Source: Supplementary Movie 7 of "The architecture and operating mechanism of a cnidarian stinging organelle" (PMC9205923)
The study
The authors use live and super-resolution imaging, 3D electron microscopy and gene knockdown in the sea anemone Nematostella vectensis to study how nematocysts work. A nematocyst is a pressurised capsule, built inside a stinging cell, that holds a coiled thread made of a short, rigid shaft and a long, thin tubule.

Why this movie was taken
It is one of several fast recordings of discharge in living primary polyps; this one concerns a short basitrichous isorhiza, one of the nematocyst types of this species. Larvae were soaked in the reactive dye TRITC and grown on for days; the dye is incorporated into mature nematocysts, where it labels the shaft and tubule. Polyps were held under glass and acetic acid was added dropwise to trigger discharge. Single-channel greyscale, spinning disc confocal, 100x objective; bright means TRITC. One panel, 15 frames, printed clock from 0 to 70 ms (about 5 ms per frame). Scale bar 5 µm. No structures are labelled in the frames.

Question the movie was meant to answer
When a labelled nematocyst is triggered, how do the shape, position and length of its labelled parts change over time, and how far does the thread get during the recording?

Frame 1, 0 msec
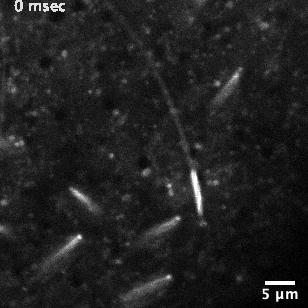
The polyp's stinging cells each hold a nematocyst, a pressurised capsule with an inverted thread packed inside: a short shaft leading from the capsule's apical opening, then a long, thin tubule. In cnidarians generally, poly-γ-glutamate and its counter-ions load the capsule osmotically to very high pressure. Triggering opens the apical lid, the shaft shoots out, and the thread turns inside out like a sleeve, carrying venom into the target. Acetic acid is used here to force that release, so TRITC on the shaft and tubule can show how each part moves, though the acid may bypass the cell's normal sensory control.

Most capsules in view still look loaded. Their shafts are compact rods roughly 6–10 µm long, several with a sharp bright end, probably the apical end near the surface, and a dimmer opposite end that fades, perhaps as it tilts out of focus or merges with the packed tubule. None of these has a thread outside it.

One nematocyst has probably fired before the clock began: a very bright rod about 7–8 µm long, likely its shaft, continues into a faint, thin filament at least 25 µm long, consistent with a released tubule. The stimulus therefore seems to be working already, while neighbouring capsules remain undischarged.

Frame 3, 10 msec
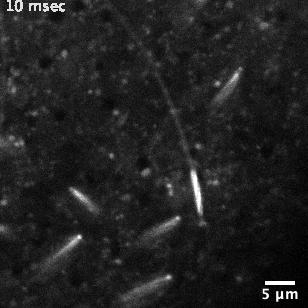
No nematocyst fires during these 10 ms. The loaded capsules keep their shafts in place, with the same bright ends and at about the same lengths, so their apical openings are probably still sealed against the internal pressure. Shaft ejection in other nematocysts takes from under a microsecond to a few milliseconds, so a discharge beginning here would probably have shown as a sudden jump. Acid evidently does not fire all neighbours together; each may reach its own release threshold at a different time.

The already fired nematocyst is steady too: its bright shaft neither shifts nor lengthens, and the visible filament holds its course. This supports discharge before the recording, although the far tip is too faint to rule out continued eversion there. A small, dim, forked spot at the shaft end opposite the tubule could be the opened apical flaps of its emptied capsule, whose wall is unlabelled.

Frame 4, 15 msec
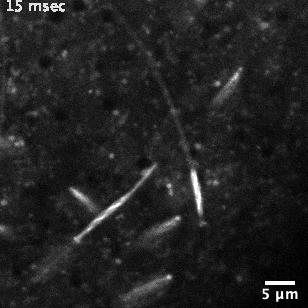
A loaded nematocyst has fired: within one 5 ms interval its shaft has left the capsule and the labelled thread reaches about 18 µm beyond the apical opening, an average of at least 3–4 mm/s. The shaft is probably already everted along its whole length. It forms a thick segment about 11 µm long, only a little longer than the packed shaft of about 9 µm, and shows oblique bright and dark streaks that fit helically wound filaments. It ends in an abrupt step to a thread about 7–8 µm long and much thinner, probably tubule that has begun to evert. The passage of the shaft itself falls between two frames.

In the capsule, a broad, dim haze about 9 µm long remains, slightly brighter at the rear than before firing. It is probably tubule still packed and waiting to evert.

The sharp apical spot has become a small flared base, consistent with opened flaps and strengthening that reading of the earlier fired nematocyst. It sits about 0.6 µm farther back than the spot did, probably a recoil of the capsule as the shaft left, though splaying flaps would also shift it. The other loaded neighbours stay unfired, so release is still local to single capsules.

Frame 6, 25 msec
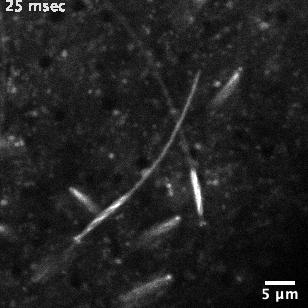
The fired nematocyst is now everting its tubule, and eversion is slowing. The thread grows from about 18 µm to roughly 29 µm at 20 ms and about 36 µm at 25 ms. Its tip therefore advances at about 2.1 mm/s, then 1.3 mm/s, after the faster initial burst. Falling capsule pressure and greater drag along a longer thread could both contribute.

The portion already laid down stays on its course while length appears at the tip. This fits eversion at the front, with inverted tubule travelling up through the everted sleeve. The thick, streaked shaft stays next to the opening at about 11 µm, so all the new length is tubule. The tubule just beyond the shaft, bright at 15 ms, loses about a quarter of its TRITC signal by 25 ms. Either the fresh sleeve is stretching thinner or the inverted tubule passing through it is less densely packed.

The capsule haze clears first from the half near the opening, with a thin strand leading forward, as expected if packed tubule is being drawn out; the rear haze has not yet dimmed. Loaded neighbours remain unfired.

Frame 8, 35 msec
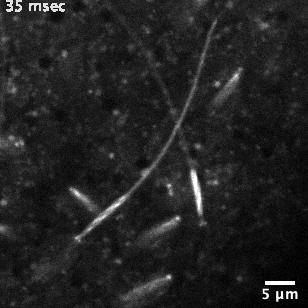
The nematocyst is still everting its tubule, but its tip slows abruptly. The thread lengthens from about 36 µm to 43 µm at 30 ms, roughly 1.5 mm/s and so no slower than in the preceding interval. It then gains only about 1.5 µm by 35 ms, or 0.3 mm/s. The slowing is probably real. The thread stays about as bright to its end, and that end is cut off as sharply as at 30 ms, which a tubule gradually tilting out of focus would not show. Stored energy may be running down, or resistance to passing inverted tubule through an ever longer sleeve may be rising. An obstacle at the tip could also stop it, and nothing here separates these causes.

The laid-down tubule and the thick shaft next to the opening keep their positions while the front advances, further supporting eversion at the tip. The half of the capsule nearest the opening has now almost cleared of TRITC haze, while the rear has dimmed only slightly, suggesting that packed tubule has fed forward and some remains. No neighbour has fired, so discharge here does not immediately set off nearby capsules.

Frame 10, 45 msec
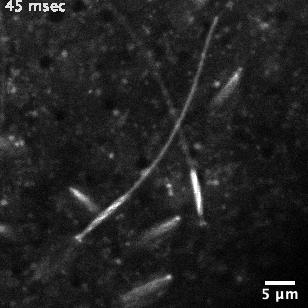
Eversion has stalled. The thread gains only about 0.5 µm by 40 ms and nothing measurable by 45 ms, leaving about 45 µm outside the capsule. The tubule is as bright at its end as along the stretch behind it, and the end is sharp, so this is more likely the true tip than the point where the tubule leaves focus, although a steep turn at the tip cannot be excluded. The nematocyst may have spent most of its driving pressure, or friction between the inverted tubule and its everted sleeve may now balance what remains.

The capsule still holds a weak TRITC haze, mostly at the rear, and it has stopped fading, so tubule is probably left inside and eversion is incomplete so far. Fully everted basitrichous threads of this species have been measured at 90–110 µm [PMC3145756], about twice the length seen here.

The shaft stays at about 11 µm and the tubule beyond it holds its curve. The flared base is again forked, like that of the earlier fired nematocyst, supporting opened apical flaps. It has crept about 0.3 µm forward since firing, as if the recoiled capsule were settling back. No neighbouring nematocyst has fired.

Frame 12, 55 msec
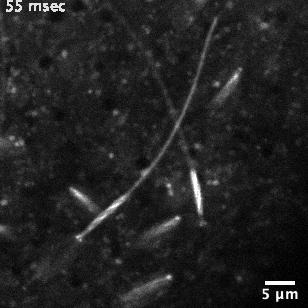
The thread remains stalled: its end stays about 45 µm from the opening and the tubule keeps its course. The shaft, still about 11 µm long, keeps the oblique streaks it has shown since it came out, so they are a standing feature of its structure. The study's wider work describes the shaft as helically wound filaments, which could give such streaks. The tubule just beyond the shaft is about a tenth dimmer at 55 ms than at 50 ms, hardly more than it varies from frame to frame, and it does not become narrower. This is no sign that inverted tubule has cleared from the sleeve.

There is also no bright boundary travelling along the thread. In another recording from this study (Supplementary Movie 11), the inverted tubule keeps advancing inside a thread whose tip has already stopped, and its rear shows as such a boundary. Here either inner transport has stopped with the tip, or inverted tubule still fills the whole sleeve, so that no rear end passes through the thread.

A faint haze persists in the capsule at an unchanged level, which fits tubule left inside. Loaded neighbours remain unfired.

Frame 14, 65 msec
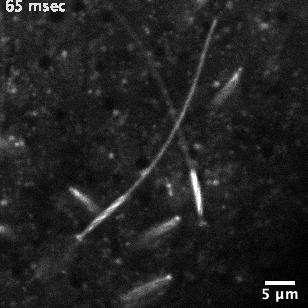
The fired nematocyst has settled into a nearly steady state. Its thread reaches just under 45 µm along the same curve, and the shaft keeps its length and its oblique streaks, so no further eversion is visible. The tubule just beyond the shaft is as bright as during the early stall, so the small dip at 55 ms was passing and says nothing about inverted tubule clearing.

The ends of the thread are slowly drawing together. The tip has come back about 0.4 µm since 40 ms, while the flared base has moved forward by about 0.2 µm and the neighbours have not shifted. This could be slight elastic shortening as pressure in the thread falls, with the capsule settling forward after its recoil; a small tilt of the tip would look similar. The far half of the tubule has brightened somewhat. That might be labelled inverted tubule gathering toward the tip, or that stretch coming slightly better into focus.

The capsule haze also persists. If it is unreleased tubule, eversion is still incomplete; residual labelled material or out-of-focus signal is the alternative. No loaded neighbour has fired.

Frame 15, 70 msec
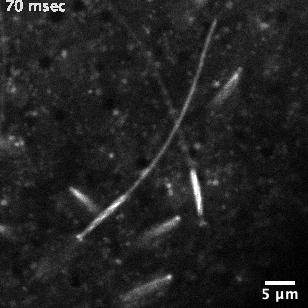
The fired nematocyst gains no length: the thread reaches about 44–45 µm, with its 11 µm shaft beside the opening. The shaft's oblique streaks are slightly softer but follow the same pattern, so its wound structure has not visibly changed. The base is now back near where the apical spot lay before firing, and the tip is about 0.6 µm short of its farthest point. The thread has therefore shortened by nearly 1 µm since 40 ms, which suggests slow elastic relaxation rather than continued eversion.

The tubule runs thin for about 4 µm beyond the shaft and then appears to thicken. A bright spot already lay there before the thread arrived, so the apparent step is probably overlap with that spot and not the rear end of inverted tubule.

Overall, this nematocyst made most of its visible thread in about 25 ms: a fast shaft burst, slower tubule eversion, then roughly 30 ms without further advance. Eversion was probably incomplete: haze persists in the rear of the capsule, and the thread is about half the 90–110 µm reported for basitrichous threads of this species [PMC3145756]. The loaded neighbours never fire.

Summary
A nematocyst stores pressure and an inverted thread behind an apical lid. When the lid opens, shaft then tubule turn inside out like a sleeve, new length appearing at the tip. One capsule had evidently fired before the clock began. A second, with a packed shaft about 9 µm long, stayed loaded through 10 ms and fired before 15 ms, when its thread already reached about 18 µm beyond the opening: roughly 11 µm of thick, streaked shaft, then tubule.

The thread grew to about 29 µm at 20 ms, 36 µm at 25 ms, 43 µm at 30 ms and 44–45 µm at 35 ms. Laid-down portions held their course, which supports eversion at the front. It reached about 45 µm at 40 ms and then stopped, with a sharp, bright tip, so the stall is probably real; falling pressure, friction or an obstacle could cause it. The capsule's TRITC haze cleared near the opening by about 30–35 ms, but most of the rear haze remained to the end. Loaded neighbours did not fire, so discharge did not spread between capsules within this window.

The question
The movie answers it largely. A compact internal shaft (0–10 ms) is replaced by an external thread (15 ms), with an 11 µm thick segment, probably the shaft, next to the opening and a thin, curved tubule beyond it. Tip advance is clear from 15 to 40 ms; the thread then stays at about 44–45 µm through 70 ms. This is probably a partial eversion, as the authors' caption also calls it: rear haze remains, and fully discharged basitrichous threads of this species have been measured at 90–110 µm [PMC3145756].

Ejection itself falls between two frames, so 3–4 mm/s is only a minimum average speed, and shaft eversion is not resolved. The capsule wall is unlabelled, so pressure and volume loss are not seen.

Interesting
The opening of the fired capsule sits about 0.6 µm farther back at 15 ms than at 0 ms, then creeps forward to its old position by 70 ms while neighbours stay still. From 40 ms the tip also draws back by about 0.6 µm, as it does by about 0.8 µm after arrest in Supplementary Movie 11. This could be recoil followed by elastic relaxation of cell and thread. Confidence is moderate, since splaying flaps or a tilting tip also shift the ends. Tracking a labelled capsule wall at higher speed would test it.

In Supplementary Movie 11, inverted tubule keeps moving inside a stalled thread, its rear end visible as a travelling bright boundary. Here no such boundary appears, although the far half of the tubule brightens by roughly 10–15% during the stall. Inner tubule may have stopped, or may still fill the sleeve and gather slowly toward the tip. Confidence is low; bleaching a mark on the inner tubule would decide.

Each newly everted stretch of tubule is brightest when fresh, then dims over about 10 ms. The sleeve may stretch, or the tubule passing through it may become less densely packed. Confidence in the dimming is moderate, in its cause low; measuring sleeve diameter at higher resolution would separate them.

